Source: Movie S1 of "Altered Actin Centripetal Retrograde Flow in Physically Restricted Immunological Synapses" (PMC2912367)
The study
The authors let live Jurkat T cells settle on a glass-supported lipid bilayer that stands in for an antigen presenting cell. The bilayer carries mobile anti-CD3ε antibody, which binds and triggers T cell receptors (TCR). Chromium lines 5 nm high on the glass divide the bilayer and act as barriers to sideways diffusion in it. They ask how TCR clusters and the actin cytoskeleton are physically related.

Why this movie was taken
It films actin and TCR together in one cell on the patterned bilayer. Two greyscale panels are stacked, without labels; from their appearance, the top is EGFP-actin and the bottom is anti-CD3ε on Texas Red streptavidin, which marks ligated TCR (this assignment is inferred). The dark, near-vertical lines in the bottom panel are taken to be the chromium lines, stated spacing 2 µm. Spinning disk confocal at 37°C, within 10 min of cell landing, 1 frame per second, 39 frames. No scale bar or clock is printed.

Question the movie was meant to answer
How do the actin signal and the TCR clusters behave over time on a bilayer divided by barriers?

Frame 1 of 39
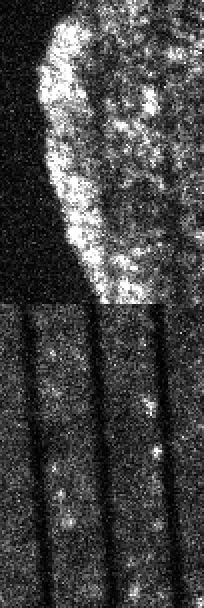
A Jurkat T cell is spreading on a bilayer that mimics an antigen-presenting cell, and we see part of its contact with one free edge. Mobile anti-CD3ε binds TCRs and gathers them into clusters. In T cells generally, TCR signalling drives Arp2/3-dependent actin assembly at the periphery; the network then flows inward, aided by myosin II contraction deeper in, and carries clusters toward the contact centre. The chromium lines stop bilayer-bound anti-CD3ε, and so the TCRs linked to it, but not the actin inside the cell. The test is what happens to the actin flow, and to its grip on a cluster, when that cluster can go no further.

The cell already has a polarised cortex: EGFP-actin is concentrated in a dense margin about 1 µm wide (judged from the 2 µm line spacing), probably a lamellipodium, with a sparser, patchy network behind it. Ligated TCR has formed small clusters. Some lie beneath the actin-rich margin, probably newly formed; others sit deeper, close to the outward-facing side of a barrier, as expected if inward transport has been blocked there. One of these coincides with a bright actin patch, hinting at local association. A single frame cannot show flow or trapping.

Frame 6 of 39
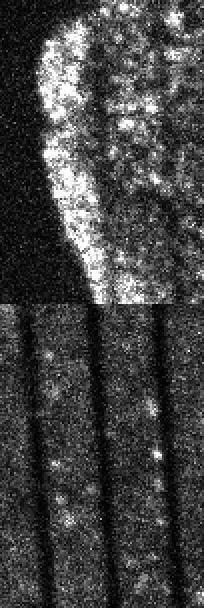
The cell already runs a steady inward actin flow, while the TCR clusters nearest the deeper barrier hardly move with it. In the margin, EGFP-actin texture shifts inward at about 0.06 µm/s, and fainter streaks behind the margin move the same way, passing beneath the chromium line. Assembly at the cell edge is probably pushing the network back, since the outline stays put or advances only slightly while actin leaves it. At this speed, actin should travel about 0.3 µm in these five seconds; the two brightest ligated TCR clusters beside the deeper barrier shift by less than 0.2 µm, and not inward across it. They are therefore not riding freely on the network.

Clusters under the actin-rich margin also move little, although actin flows over them, so barrier trapping is not yet separable from weak coupling. The actin patch at the upper barrier cluster persists while its shape changes, so its filaments may be turning over in place. The brightest cluster has no equally strong patch, so the association is not uniform. The dark strip behind the margin follows a chromium line, so shading may exaggerate the boundary between dense and sparse actin.

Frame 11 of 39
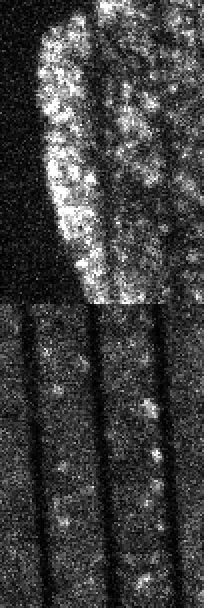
The cell begins to show the contrast expected of barrier trapping: one TCR cluster in the outer corridor travels inward with the actin while those at the deeper barrier stay put. This ligated TCR cluster, beneath the actin-rich margin, drifts about 0.2 µm in five seconds (roughly 0.04 µm/s), close to the margin's actin flow of about 0.05 µm/s, so the flow probably carries it. The brightest outer-corridor cluster instead edges about 0.1 µm outward, against the flow. Moving actin alone does not decide a cluster's motion; the grip between them must vary. In the next corridor, a low cluster still short of its barrier closes up and shifts inward by nearly 0.2 µm.

The two brightest barrier clusters remain fixed within about 0.05 µm, although actin behind the margin streams inward past them at about 0.04 µm/s. The patch at the upper barrier cluster persists within that flow, favouring local renewal or retention there. Other actin foci sharpen and blur without a matching TCR cluster, so not all foci mark receptors.

The margin's thin region fills in, and the lower stretch of the edge protrudes about 0.2 µm, so assembly there outpaces the inward flow.

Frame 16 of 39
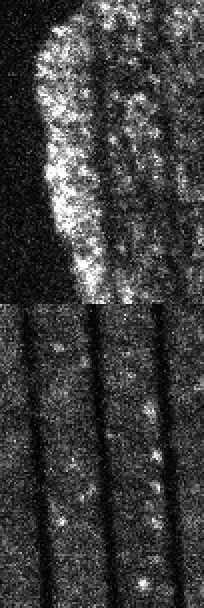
The cell now shows its clearest sorting of TCR clusters so far: some ride the actin flow while others are held at barriers. Under the actin-rich margin, two ligated TCR clusters drift inward by roughly 0.35 µm in five seconds (about 0.07 µm/s). The margin's actin moves at a similar rate, about 0.05 µm/s on average, so these clusters are probably well coupled to it. The line of clusters along the deeper barrier stays within about 0.1 µm, and two clusters near the outward-facing side of the next barrier out also barely move. Actin nevertheless keeps flowing inward around the deeper row at about 0.045 µm/s.

Barriers cannot explain every pause, however: the brightest outer-corridor cluster makes no inward progress beneath moving actin, and a bright one about 1 µm short of the deeper barrier is stationary too. The latter becomes more compact, perhaps as receptors pack together.

Behind the margin, a large EGFP-actin patch breaks up within seconds while the barrier clusters persist, so TCR clusters outlast local actin structures. Actin at the upper barrier cluster weakens, yet the cluster stays put. Along the middle of the margin the edge hardly moves although actin flows away from it, so new assembly must roughly replace what leaves; the lower edge creeps outward.

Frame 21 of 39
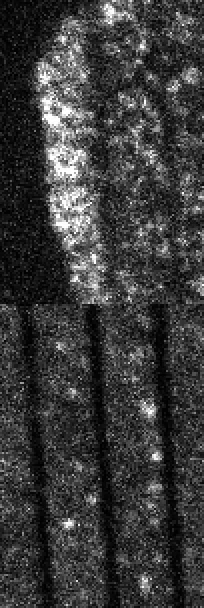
Transport of the T cell's TCR clusters continues under the actin margin, while those at the deeper barrier stay held. The bright ligated TCR cluster of the outer corridor, which had slipped slightly outward over the preceding seconds, now reverses and moves inward about 0.2 µm, mostly in the last seconds. Actin was flowing inward beneath it all along, so what changed was probably its coupling to actin rather than the flow itself. Another cluster that had just moved fast now stands still, although actin around it continues at nearly 0.06 µm/s: coupling is lost as well as gained. A neighbouring streak compacts into one cluster a little closer to the next barrier. The inner clusters stay within about 0.1 µm; the upper one brightens again while lower ones fade, so intensity is a poor guide to receptor gain.

Just behind the margin, an EGFP-actin focus brightens, creeps inward at about the speed of the surrounding network, then disperses; another stays nearly fixed before fading. Neither has a clear TCR match. Most actin texture here flows inward at about 0.045 µm/s and loses its pattern within several seconds, so the network turns over as it moves. Actin at the upper barrier cluster is now fragmented, although the cluster stays put, so a stable patch is not needed to hold it.

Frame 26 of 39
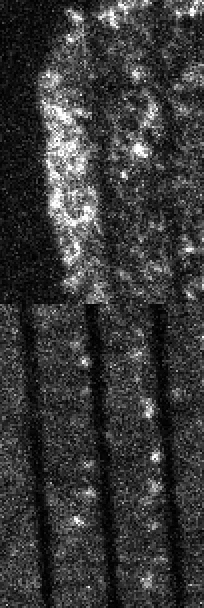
The T cell delivers more TCR clusters to the barrier beneath its actin margin, so a second held row is forming there. The bright ligated TCR cluster that had resumed moving continues inward by about 0.3 µm (0.06 µm/s), the same speed as the margin's actin, and two neighbours keep a similar pace. Another pauses, then travels about 0.4 µm in three seconds, faster than earlier drifts and fading as it goes. Two others beside this barrier stay within roughly 0.1 µm; one of them brightened where it sits. Stopping at two successive barriers, with actin flowing inward past both, favours physical trapping over one fixed stopping zone in the cell.

Behind the margin, an EGFP-actin streak condenses within about two seconds into a bright focus that then stays fixed while neighbouring actin moves on. It lies about 0.5 µm outward of a held cluster, so it may reflect renewed assembly at one spot or a local anchor rather than receptor-bound actin. An actin arc now overlaps the upper barrier cluster, consistent with intermittent association.

The upper end of the margin dims and its edge begins to fall back, by about 0.2-0.3 µm, while the lower edge protrudes about 0.2 µm. Assembly is redistributing along the edge, no longer replacing the network that flows away at the upper end.

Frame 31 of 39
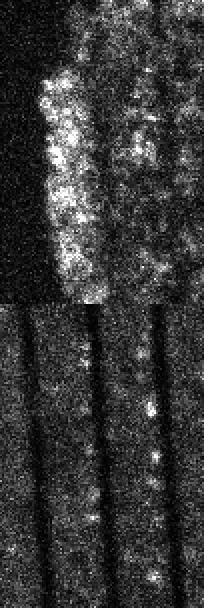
The T cell's actin flow speeds up in the margin, and the TCR clusters it carries speed up with it until the barrier stops them. Margin EGFP-actin now moves inward at about 0.07-0.09 µm/s, against 0.06 µm/s before. The bright ligated TCR cluster travels about 0.45 µm in five seconds without a clear pause, also near 0.09 µm/s, so it keeps pace with the network. It ends near a slower neighbour beside the barrier; the neighbour dims but both remain separate. Two clusters higher up, having reached the same barrier, go no further inward but slide along it by about 0.4-0.5 µm in opposite directions, toward each other. This fits a barrier that blocks only motion across it, although the sideways drive is not visible.

In the next corridor, the low cluster that had stalled short of the deeper barrier drifts about 0.2 µm closer. The brightest held cluster stays fixed, and the upper one grows compact and brighter although its overlapping actin arc has largely gone. The stationary EGFP-actin focus fragments in place while actin around it flows inward.

The upper end of the margin collapses: its edge retracts about 0.5 µm in these five seconds and its actin fades, while the middle of the edge holds its position. Faster inward flow with too little new assembly could explain part of this; added contraction is possible.

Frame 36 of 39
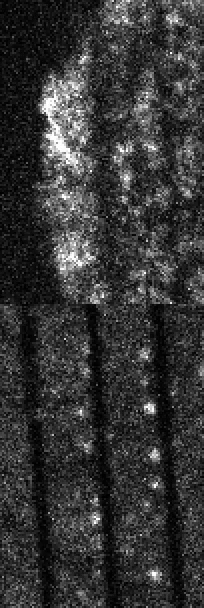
The T cell reorganises part of its actin margin within about two seconds while the network keeps flowing inward and the TCR clusters at the barriers stay behind. In the upper margin, a diffuse EGFP-actin patch sharpens into a straight, oblique band roughly 2 µm long, running from the edge inward. This may be filament bundling or a membrane fold. No row of ligated TCR follows it. Below the band, the margin loses much of its actin signal while its faint outline protrudes about 0.2 µm, so dense actin and local advance do not always coincide. The far upper end recedes further and is now almost empty of dense actin.

Margin actin moves inward at about 0.07 µm/s. At the outer barrier, the fast-moving TCR cluster covers a last 0.1 µm within two seconds, then stops and brightens beside the line while that flow continues, as expected of trapping. A weaker cluster higher up seems to slide about 0.2 µm along the barrier, possibly driven by the part of the actin force the line does not block. The deeper row stays within about 0.1 µm. In the corridor outward of it, a new actin patch forms over two to three seconds and stays in place, without a matching TCR cluster, again showing TCR-independent remodelling.

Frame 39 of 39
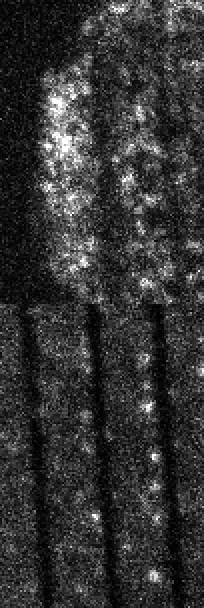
The T cell dismantles its oblique actin band within about three seconds while its TCR clusters stay at the barriers. The band breaks into foci, and its two brightest parts shift inward by about 0.2 µm (roughly 0.07 µm/s) while the nearby edge stays put. The rest of the margin moves inward at a similar 0.08 µm/s, so the fragments are probably carried by the retrograde flow. So brief a structure is probably a transient bundle or fold.

At the outer barrier, a weaker TCR cluster slides about 0.4 µm along the line toward the trapped bright one, and the two become one compact spot, probably by fusion. In the deeper row, a faint cluster that had lagged outward fades, while one already beside the line brightens. Receptors may have passed between them, but no step is seen. The other held clusters barely move.

Over the whole movie, actin flows inward continuously, beneath both barriers and past the clusters held there, while TCR clusters follow it intermittently and stop at the lines. Moving clusters often match the actin speed; held ones let it slide by. This fits dynamic, slipping coupling rather than permanent attachment, but the movie does not show the linkage directly.

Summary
The T cell drives a continuous inward flow of cortical actin, which carries anti-CD3ε-ligated TCR clusters until chromium lines in the bilayer stop them. EGFP-actin itself is not stopped: it moves inward at about 0.065 µm/s near the edge and 0.045-0.05 µm/s deeper in, beneath both lines and past the held clusters. At 0 s TCR clusters are scattered under a dense actin margin and a few already lie at the deeper barrier. From about 5 to 32 s, individual clusters drift inward at roughly 0.04-0.1 µm/s, with pauses. By 30 s a second row has collected at the next barrier out, where almost none lay at the start. The brightest deeper clusters stay within about 0.1-0.2 µm throughout, and a low one that began short of the line comes to rest close to them. Some clusters slide along a barrier after reaching it. Margin flow rises after about 25 s, to 0.07-0.09 µm/s. Over 38 s the margin's lower edge advances almost 1 µm, while its upper end dims and retracts about 1 µm, mostly after 20 s.

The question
The movie answers this well for motion. Actin flows inward throughout; TCR clusters follow, then stop on the outward-facing side of two successive barriers (compare frames 1, 21, 31 and 39) while actin slides past. The bright outer-corridor cluster is the best case: between frames 26 and 31 it moves at about actin speed, near 0.09 µm/s, and from frame 33 it is stationary under moving actin. Held clusters and continuing flow together mean that the link slips, which fits frictional, dissipative coupling. The flow speed is in the range reported for Jurkat cells on anti-CD3, 0.085-0.095 µm/s at the lamellipodium (PMC5778112), if somewhat slower. Actin slows by about a third from the edge to the deeper row, but no more in line with held clusters than between them. Drag from the held clusters or the normal change from lamellipodium to inner network could explain this. Actin is enriched at some held clusters for part of the movie and not at others. A comparison with an unpatterned bilayer is needed to measure drag.

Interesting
1. TCR clusters lose and regain their grip on actin. One stands still for about seven seconds over flowing actin; the bright one slips about 0.25 µm outward before joining the flow. Coupling may switch on and off, or local adhesion may hold clusters. The motions are fairly certain, the cause is not. A minority of clusters moved outward in Jurkat cells elsewhere (PMC12936205). Track many clusters together with local actin flow, with and without low-dose latrunculin or myosin II inhibition.

2. The dense actin margin stays within the outer corridor although its network flows across the line, so much of it probably disassembles near there. Its edge also ends nearly parallel to the outermost line. Lines might influence network organisation, perhaps through held receptors. Confidence is low: the alignment may be chance, and line shading sharpens the inner boundary. Vary line spacing and angle, and use a membrane dye to find the true edge.

3. Some actin structures defy the flow. Two bright foci stay fixed for several seconds while surrounding actin moves on, neither centred on a TCR cluster, and an oblique band forms in about two seconds and then breaks up. The foci may be renewed in place by local nucleation; the band could be a bundle or a membrane fold. The events are clear, their identity is a guess. Image actin with a membrane marker in TIRF, then test formin or Arp2/3 inhibitors.

